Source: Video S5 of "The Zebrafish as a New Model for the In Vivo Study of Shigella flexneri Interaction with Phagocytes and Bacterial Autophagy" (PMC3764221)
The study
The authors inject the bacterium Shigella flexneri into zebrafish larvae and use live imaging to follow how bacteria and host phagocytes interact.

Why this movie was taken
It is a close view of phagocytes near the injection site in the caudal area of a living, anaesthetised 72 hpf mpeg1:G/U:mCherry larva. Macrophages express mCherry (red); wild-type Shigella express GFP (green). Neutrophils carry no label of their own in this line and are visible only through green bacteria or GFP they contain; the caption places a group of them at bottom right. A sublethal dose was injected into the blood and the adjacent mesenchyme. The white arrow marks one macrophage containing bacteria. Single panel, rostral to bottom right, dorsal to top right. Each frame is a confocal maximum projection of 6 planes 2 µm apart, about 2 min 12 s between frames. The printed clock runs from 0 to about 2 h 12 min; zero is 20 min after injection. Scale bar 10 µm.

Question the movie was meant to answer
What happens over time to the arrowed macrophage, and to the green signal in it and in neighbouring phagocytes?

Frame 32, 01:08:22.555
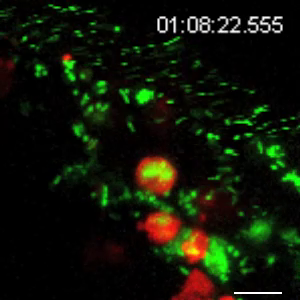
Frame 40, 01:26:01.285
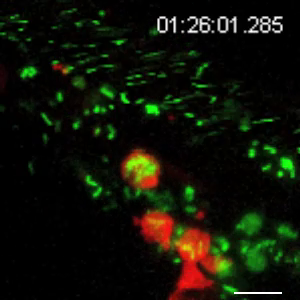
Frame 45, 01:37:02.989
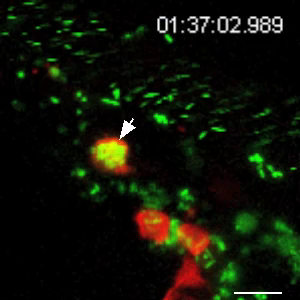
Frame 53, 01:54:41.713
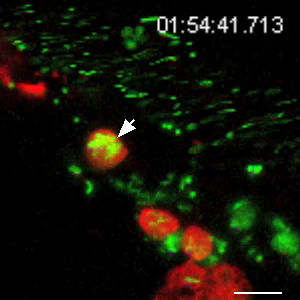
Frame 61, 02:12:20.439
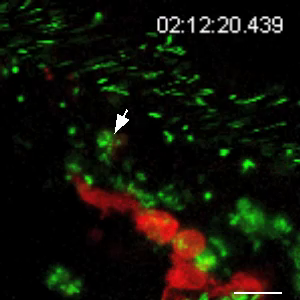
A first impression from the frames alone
A GFP-bearing probable neutrophil may approach before, not after, the macrophage fails. Frames: at frame 53, with the macrophage still strongly mCherry-positive, a clustered GFP body lies dorsal to it. At frame 54, the first frame with mCherry loss, a curved GFP-containing, mCherry-negative cell lies just dorsal, and by frame 55 it is no longer separate from the splaying rods. If the two dorsal bodies are one cell, it was already close before visible lysis. Known: neutrophils can scavenge failed infected macrophages in larvae. Inference: the dying cell may emit a signal before its membrane fails, or neutrophil contact may contribute to failure; chance arrival is also possible. The 2 min interval cannot order the events.

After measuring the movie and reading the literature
Roaming neutrophil reaches a macrophage as it bursts
In one macrophage death, a green-speckled cell, probably a roaming neutrophil, is about 24 µm away in the last frame before the burst and beside it in the next, which fits the frequent neutrophil visits seen in other movies and does not show that it was called early or did harm.

First, what could not be tested: Video S5 holds one burst, neutrophils are unlabelled, and frames are 132 s apart. So the order of arrival and burst, the neutrophil's heading and any cause are untested.

When a macrophage full of Shigella bursts, a neutrophil often takes up the remains; the source paper says so. The first reader asked whether the neutrophil was already close before the burst, hinting at an early death signal or neutrophil damage.

The two green bodies exist. In frame 53, with the macrophage fully red, a lobed, mCherry-negative, GFP-bearing body is in view. In frame 54 a curved one lies almost against the splaying rods; by frame 55 it is no longer separate, while the rod mass gains about the green it held. Macrophage red drops from 146 to 36 between frames 53 and 54 while two neighbours stay bright. But 'just dorsal' is wrong for frame 53: the body is about 24 µm away centre to centre, with a gap of about 17 µm. If it is one cell, it moved about 15 µm, 6.8 µm/min, an ordinary crawling speed. No matching body is seen in frame 52. A plume of ejected contents could also explain the curved body, because the green sums nearly balance either way.

Other movies bear on the meaning. In S6, with labelled neutrophils, contact with the doomed macrophage is scored in 20 of the 34 frames before it fails, and with a second infected cell in 30 of the same 34 without bursting it. In the last intact frame none touches the doomed cell; one is on it in the next, when it has already splayed. In S3 green-bearing cells sit beside macrophages 3 and 5 for tens of minutes before each fails. In S1 two macrophages with green cells against them are intact at the end, by eye. So visits to living infected macrophages are common in these movies, and contact does not promptly cause failure. Against this: in S6 contact was rare in frames 20-30 (1 of 11) and returned in 31-33, shortly before failure; and in S5 nothing large was near on the dorsal side at frames 47-51. These are few cells, so a weak or late effect is not excluded.

The paper prints both frames in Fig. 3C without comment on the dorsal body, and describes patrolling neutrophils engulfing dead macrophages. I found no paper on approach before macrophage failure; the nearest precedent is swarming towards a rounded, membrane-intact neutrophil in wounds.

Verdict: the bodies are real, the closeness is overstated, and the early-signal and contact-damage readings are not supported. Labelled neutrophils and a membrane dye at 10-20 s intervals would settle the order.

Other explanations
1. The curved body in frame 54 is material thrown out of the bursting macrophage and the frame-53 body is unrelated (about 15%). FOR: green is nearly conserved either way (macrophage 134k at frame 53; mass plus curved body 148k at frame 54), and the stem points at the macrophage. AGAINST: I saw no such plume at the bursts viewed closely in S3 (macrophages 3, 5) or S6 (1); the cap lies about 10 µm off and the body is gone by frame 55.
2. The dying cell signals before its membrane fails and draws the neutrophil in (about 5%). FOR: the body is in view one frame before mCherry loss; S6 contact resumes at frames 31-33 before failure at 35. AGAINST: it is then about 24 µm away, with one step and no track; visits also occur without death (S6 cell B, 30 of 34 frames; S1, 2 macrophages by eye); in S6 the visitor had left in the last intact frame.
3. Neutrophil contact helps the macrophage fail (about 4%). FOR: near-contact and failure share an interval; contact preceded failure in S6 (1 cell) and S3 (macrophages 3 and 5). AGAINST: no contact in S5 frame 53; S3 macrophage 4 faded with no green cell clearly on it; contact lasted tens of minutes without failure. One surviving cell in S6 does not exclude a slow or occasional effect.
4. Display, focus or splice artefact (about 1%). AGAINST: 2 of 2 neighbouring macrophages unchanged and frame differences normal.

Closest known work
Nearest: PMC3764221 itself (opened): same larvae, same event; reports neutrophil engulfment after macrophage death, does not measure the time before it. Left as new: only a count of contacts before failure in its own S6, too small to claim. PMC5894947 (opened): review restating the scavenger role; nothing on pre-lysis approach in the passages read. PMC8298094 (opened): neutrophils swarm to a rounded pioneer neutrophil that still excludes propidium iodide, so recruitment to a leukocyte before membrane failure has precedent; differs in being a wound and a neutrophil target. PMC5196024 (opened): Shigella and predatory bacteria in larvae; not this event. PMC7372224 (abstract only): swarming needs reinforced damage signals at a wound core. PMC3001901 (abstract only): leukocytes sense live transformed cells in larvae. PMC12830592 (abstract only): death pathways of zebrafish phagocytes in Salmonella infection. The M. marinum report the source cites as comparable (its reference 55) was searched for and did not come up. No hit described approach before macrophage failure.

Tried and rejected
A base rate of large GFP bodies near the arrowed macrophage in Video S5: bodies lie within 12 µm in 52 of 53 frames, but the detector also counts clumps of loose rods and fixed green cells, so I use it only for the local dorsal history. That history goes against my reading in part: nothing large was dorsal and near at frames 47-51, so the arrival at 53-54 is well timed to the burst. Tracing the frame-53 body back: no matching body at frame 52. A whole-patch green sum was dropped because it includes other objects. The S3 annulus count cannot tell neutrophils from free rods, and it falls to 0 around macrophage 5 at frames 72-75, so the images carry that claim. The S6 contact proxy (red in more than 10% of an annulus, single optical plane) can count one neutrophil for both cells and misses contacts out of plane; after frame 35 the tracker jumps from cell A to cell B, so only frames 1-34 are used. S4 was viewed but single contacts cannot be resolved.

